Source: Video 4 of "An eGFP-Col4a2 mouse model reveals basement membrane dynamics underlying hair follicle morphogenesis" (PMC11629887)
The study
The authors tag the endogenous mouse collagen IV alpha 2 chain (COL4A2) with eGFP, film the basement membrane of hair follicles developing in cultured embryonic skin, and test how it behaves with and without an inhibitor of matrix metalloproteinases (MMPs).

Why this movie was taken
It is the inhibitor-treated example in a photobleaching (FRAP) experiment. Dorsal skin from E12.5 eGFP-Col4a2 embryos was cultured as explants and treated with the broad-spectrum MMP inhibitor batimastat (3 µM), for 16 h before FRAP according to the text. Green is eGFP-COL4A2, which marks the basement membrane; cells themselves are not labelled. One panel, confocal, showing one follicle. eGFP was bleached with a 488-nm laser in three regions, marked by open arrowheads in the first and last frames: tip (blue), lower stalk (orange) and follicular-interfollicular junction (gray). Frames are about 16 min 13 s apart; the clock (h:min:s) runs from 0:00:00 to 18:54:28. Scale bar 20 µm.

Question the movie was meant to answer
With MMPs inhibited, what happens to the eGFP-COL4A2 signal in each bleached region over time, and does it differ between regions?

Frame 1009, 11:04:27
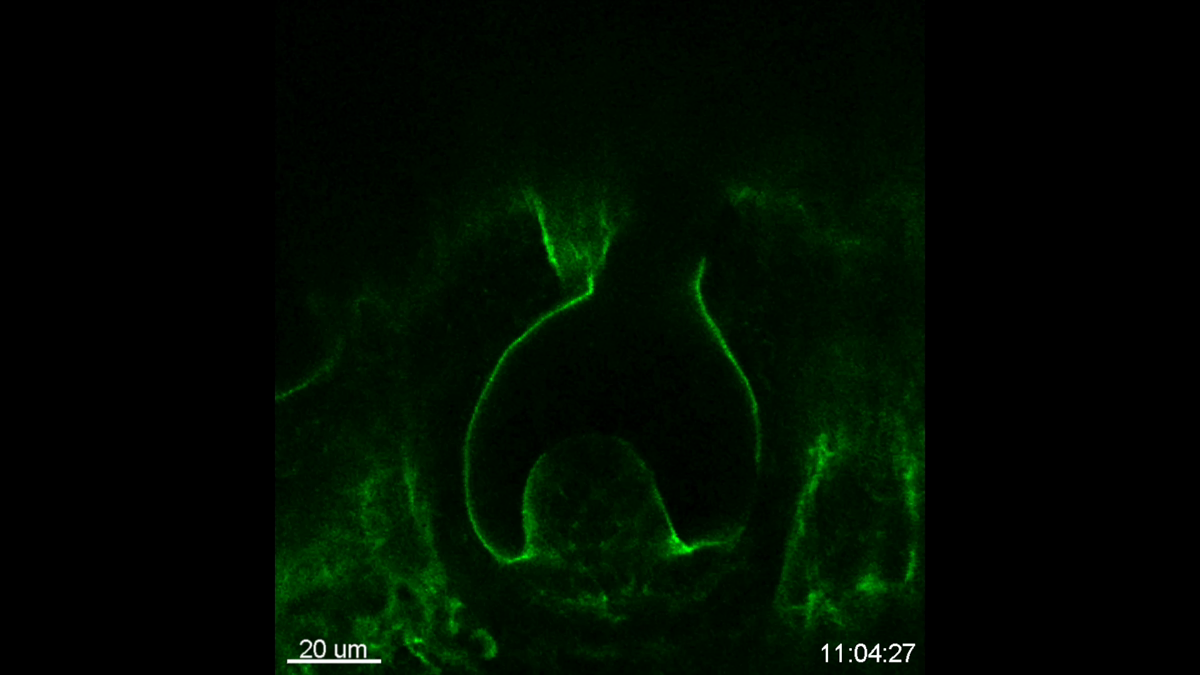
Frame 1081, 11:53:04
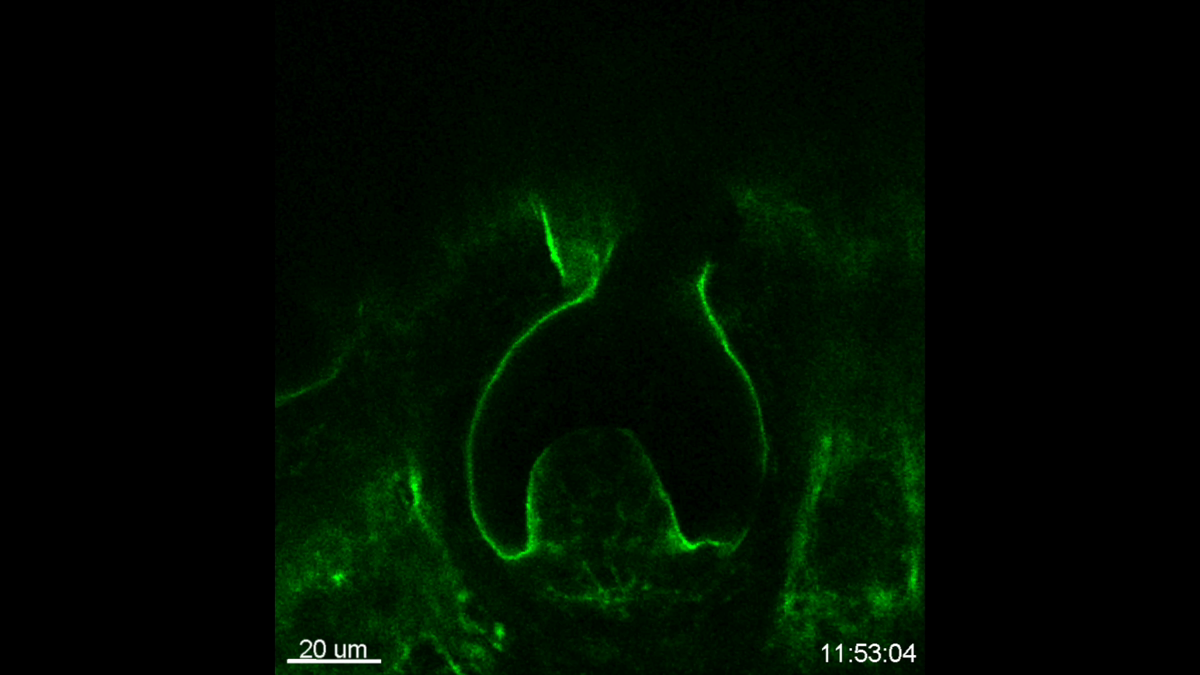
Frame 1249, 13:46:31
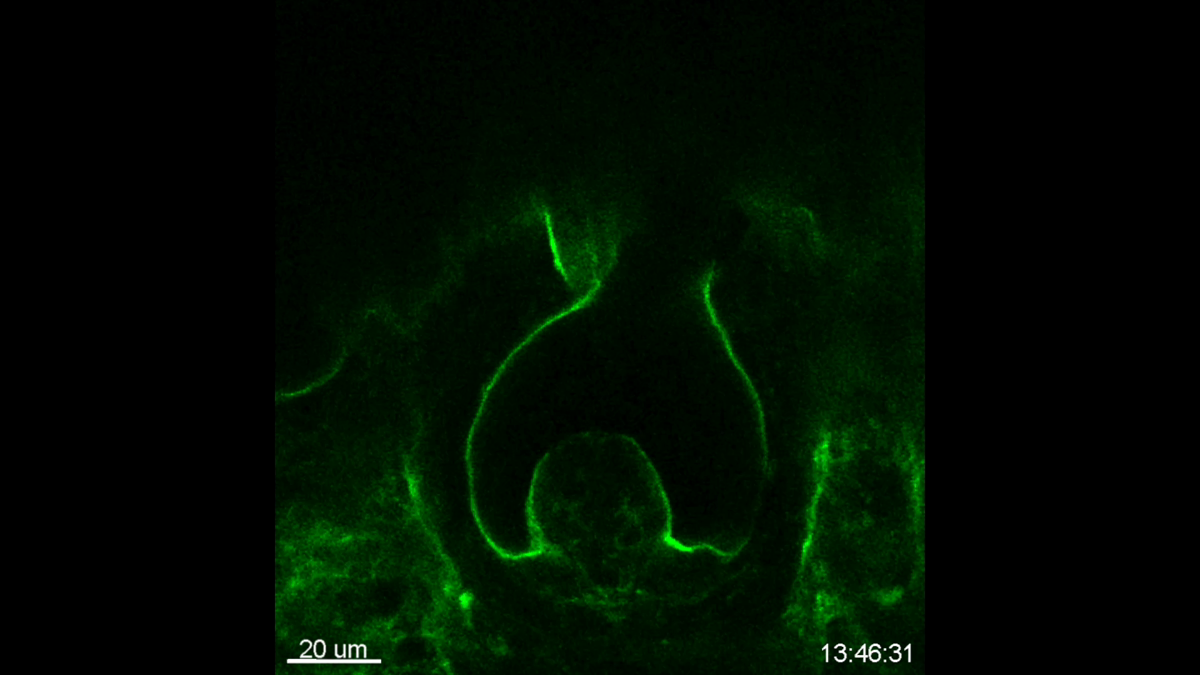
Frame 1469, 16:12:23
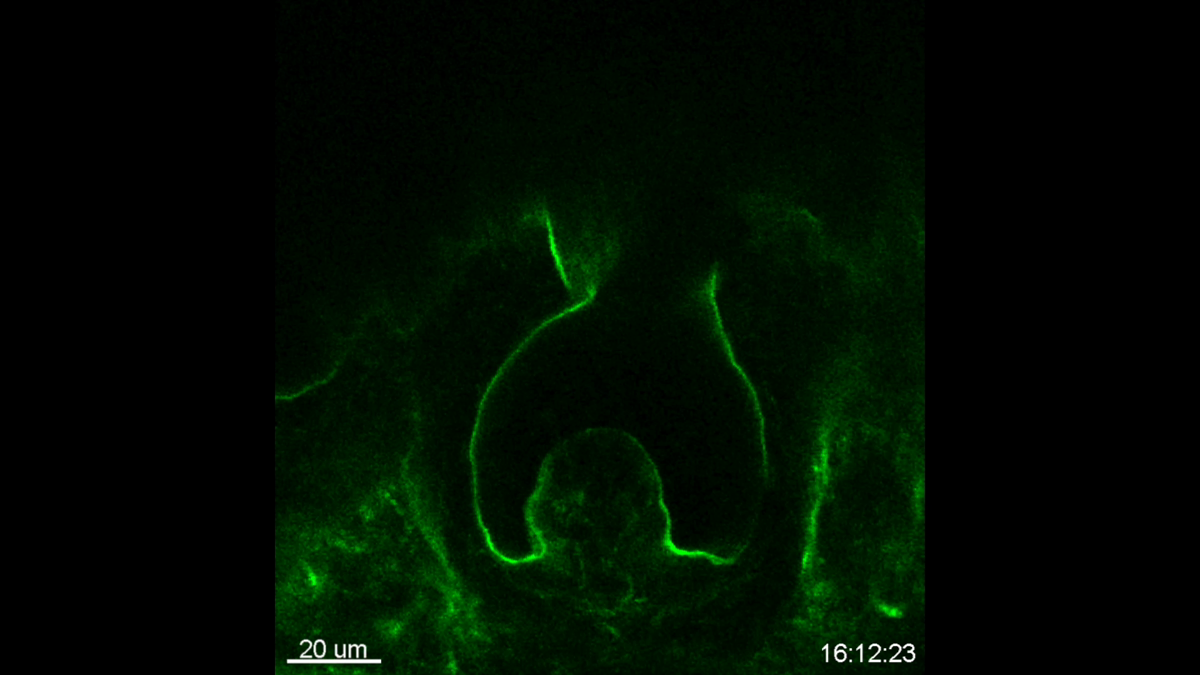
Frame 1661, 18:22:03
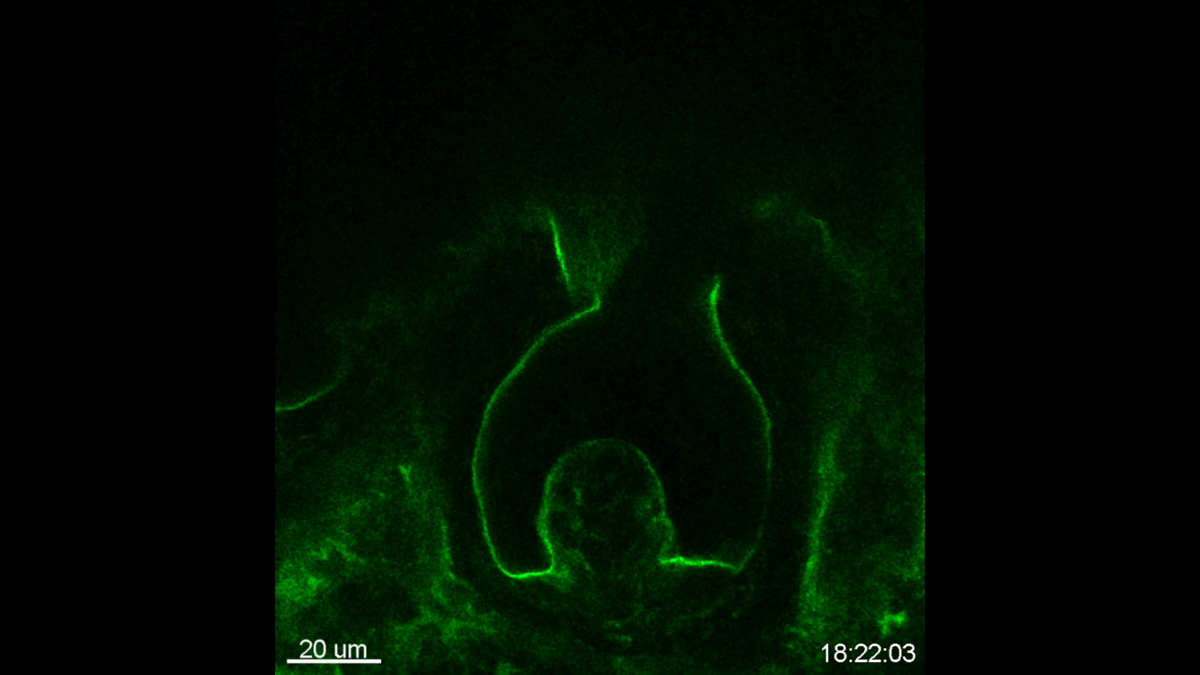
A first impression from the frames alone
Tip recovery has a long lag: about eleven flat hours, then the arc fills. Seen: a faint arc over the apex barely changes until about 11 h. It then becomes beaded and brighter by 13:46, continuous by 16:12, and reaches about half or more of the adjacent flank by the end. The brightest bead lies within the mark, not at its ends. Established: simple exchange into a bleached region recovers fastest at the start and then slows, and a crosslinked network has little lateral mobility. Inference: a late rise implies that something switched or wore off. Candidates are loss of batimastat activity after long culture, a rise in COL4A2 synthesis, or the onset of a growth step at the apex. Residual unbleached signal entering better focus could explain part of it.

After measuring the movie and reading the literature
Late refill at tip: largely an imaging effect
In the one drug-treated follicle that could be checked, the bleached tip looks level for about eleven hours and then fills, but that start falls at a one-frame brightening of most of the picture, recovery measured against the neighbouring membrane creeps up earlier, and the paper's six-follicle average shows no eleven-hour lag.

First, the limits. This is one treated follicle in one optical plane; no other treated FRAP movie exists, and the decisive tests (z-stacks, re-bleaching, fresh drug) could not be run.

Collagen IV in a growing follicle is replaced by new protein more than by sideways diffusion, so with MMPs inhibited a bleached patch should refill slowly. The reader saw something odder: a tip dark for eleven hours, then filling, as though a brake were released. In raw pixels that is fair. After a small early rise, gap signal stays near 8-12 units until 11 h and reaches about 29; a hinge at 10.5 h fits far better than a line.

But the unbleached flanks of the same dome lose about two thirds of their peak signal over the same ten hours. Measured against them, the gap climbs before 11 h in all six versions of the normalisation. The onset also coincides with a sudden change in the picture: between 11:20 and 11:36, 13 of 14 regions brighten, including epithelial interior, papilla and junction, and the dermal texture on the left matches worse than at any other time. New collagen at the tip cannot do that in sixteen minutes; a shift of the optical section could, though I cannot show that it was one. Allowing for this step moves the hinge to 14-15 h, and steps placed at seven other times work less well. The published treated-tip mean from six follicles likewise rises from early on.

Some measurements go the other way. Against the opposite stalk there is no early rise. Against the right flank the gap is level from 2.7 to 7.6 h. The gap's own jump at 11:36 is unremarkable. The left flank loses integrated signal as well as sharpness, so blur is not the whole story. And a published mean with wide error bars can hide one follicle's lag.

What survives is a faster rise after about 15 h, clear against the right flank and weak against the left. The bleached lower stalk was already recovering before 11 h, which argues against drug loss as the cause of an eleven-hour onset, but it too slightly favours a break near 15.5 h, so a shared late cause is not excluded. Unbleached membrane entering from above or below the bleached block is equally possible: the authors describe a block about 10 um deep and a 7 um plane change in a related experiment. They also warn that tissue shape and total collagen change over long recoveries.

I judge the eleven-hour lag largely an imaging effect, at about 65%. The slow recovery is published; the cause of the late rise is untested.

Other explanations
1. Unbleached membrane moving into the plane, contributing to the late rise and bead (likely part of the answer; overlaps the best explanation). In the BM-length protocol the bleach spans 10 +/- 3 one-micron planes, and Fig. S2 needed a plane 7 um away after 7 h. The bleached column inside the papilla also refills, 2.8 at 7.3 h to about 10 at 13 h. Needs z-stacks.
2. Real acceleration of incorporation after about 15 h (15%). For: gap/right flank turns at 15.2 h (b2 0.0385 v b1 0.0097 per h). Against: gap/left flank shows little or no such turn (AIC -432 v -431 for a line), one follicle, no clear bend there in the published mean.
3. Batimastat wearing off (8%). For: the bleached stalk, normalised to its neighbour, also slightly favours a break at 15.5 h (AIC -463 v -453; raw 38 v 41), which a shared cause predicts. Against: that break rests on a dip at about 15 h, the stalk was already rising before 11 h, and no wear-off is described. No replenishment is stated; I found no batimastat stability data.
4. A rise in COL4A2 synthesis (under 5%). mRNA was unchanged by the inhibitor at 16 h, which is the movie's start; later untested. Interior haze does rise about fourfold, cause unknown.
5. Lateral spread from the flanks: not favoured; the gap widens from 12.7 to about 18-19 um, which also dilutes early signal.

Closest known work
PMC11629887 (source, opened): nearest. Same experiment; slow recovery under batimastat is published, and the six-follicle mean shows no 11 h lag. What is left as new is only a possible faster rise after about 15 h in 1 follicle.
PMC7332994 (opened in passages): Drosophila embryo collagen IV, half-life about 7-14 h, turnover about 20% slower in MMP1 mutants; no bleaching lag under an inhibitor in the passages read.
PMC10557719 (opened in passages): mTurq2-Col4a1 mouse skin FRAP, mobile fraction below 15%; different tag and region, no inhibitor in the passages read.
PMC11050270 (opened in passages): single v daily batimastat in blood cancer lines; no stability figure found.

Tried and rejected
Saturating-exponential fits degenerated to a line. First gap tracking failed after 16 h and gave a false spike at 17 h. First stalk trace jumped to the wrong membrane (redone in 13). The Video 2 trace followed the arrowhead at time zero and wandered, so only the visible filling is used. Frame-to-frame correlation of gap with flanks is weak (r 0.17-0.19), so shared focus does not explain every fluctuation. My earlier statement that the stalk rises without a break was too strong: a check slightly favours a late break there. Searches on batimastat stability gave nothing usable.

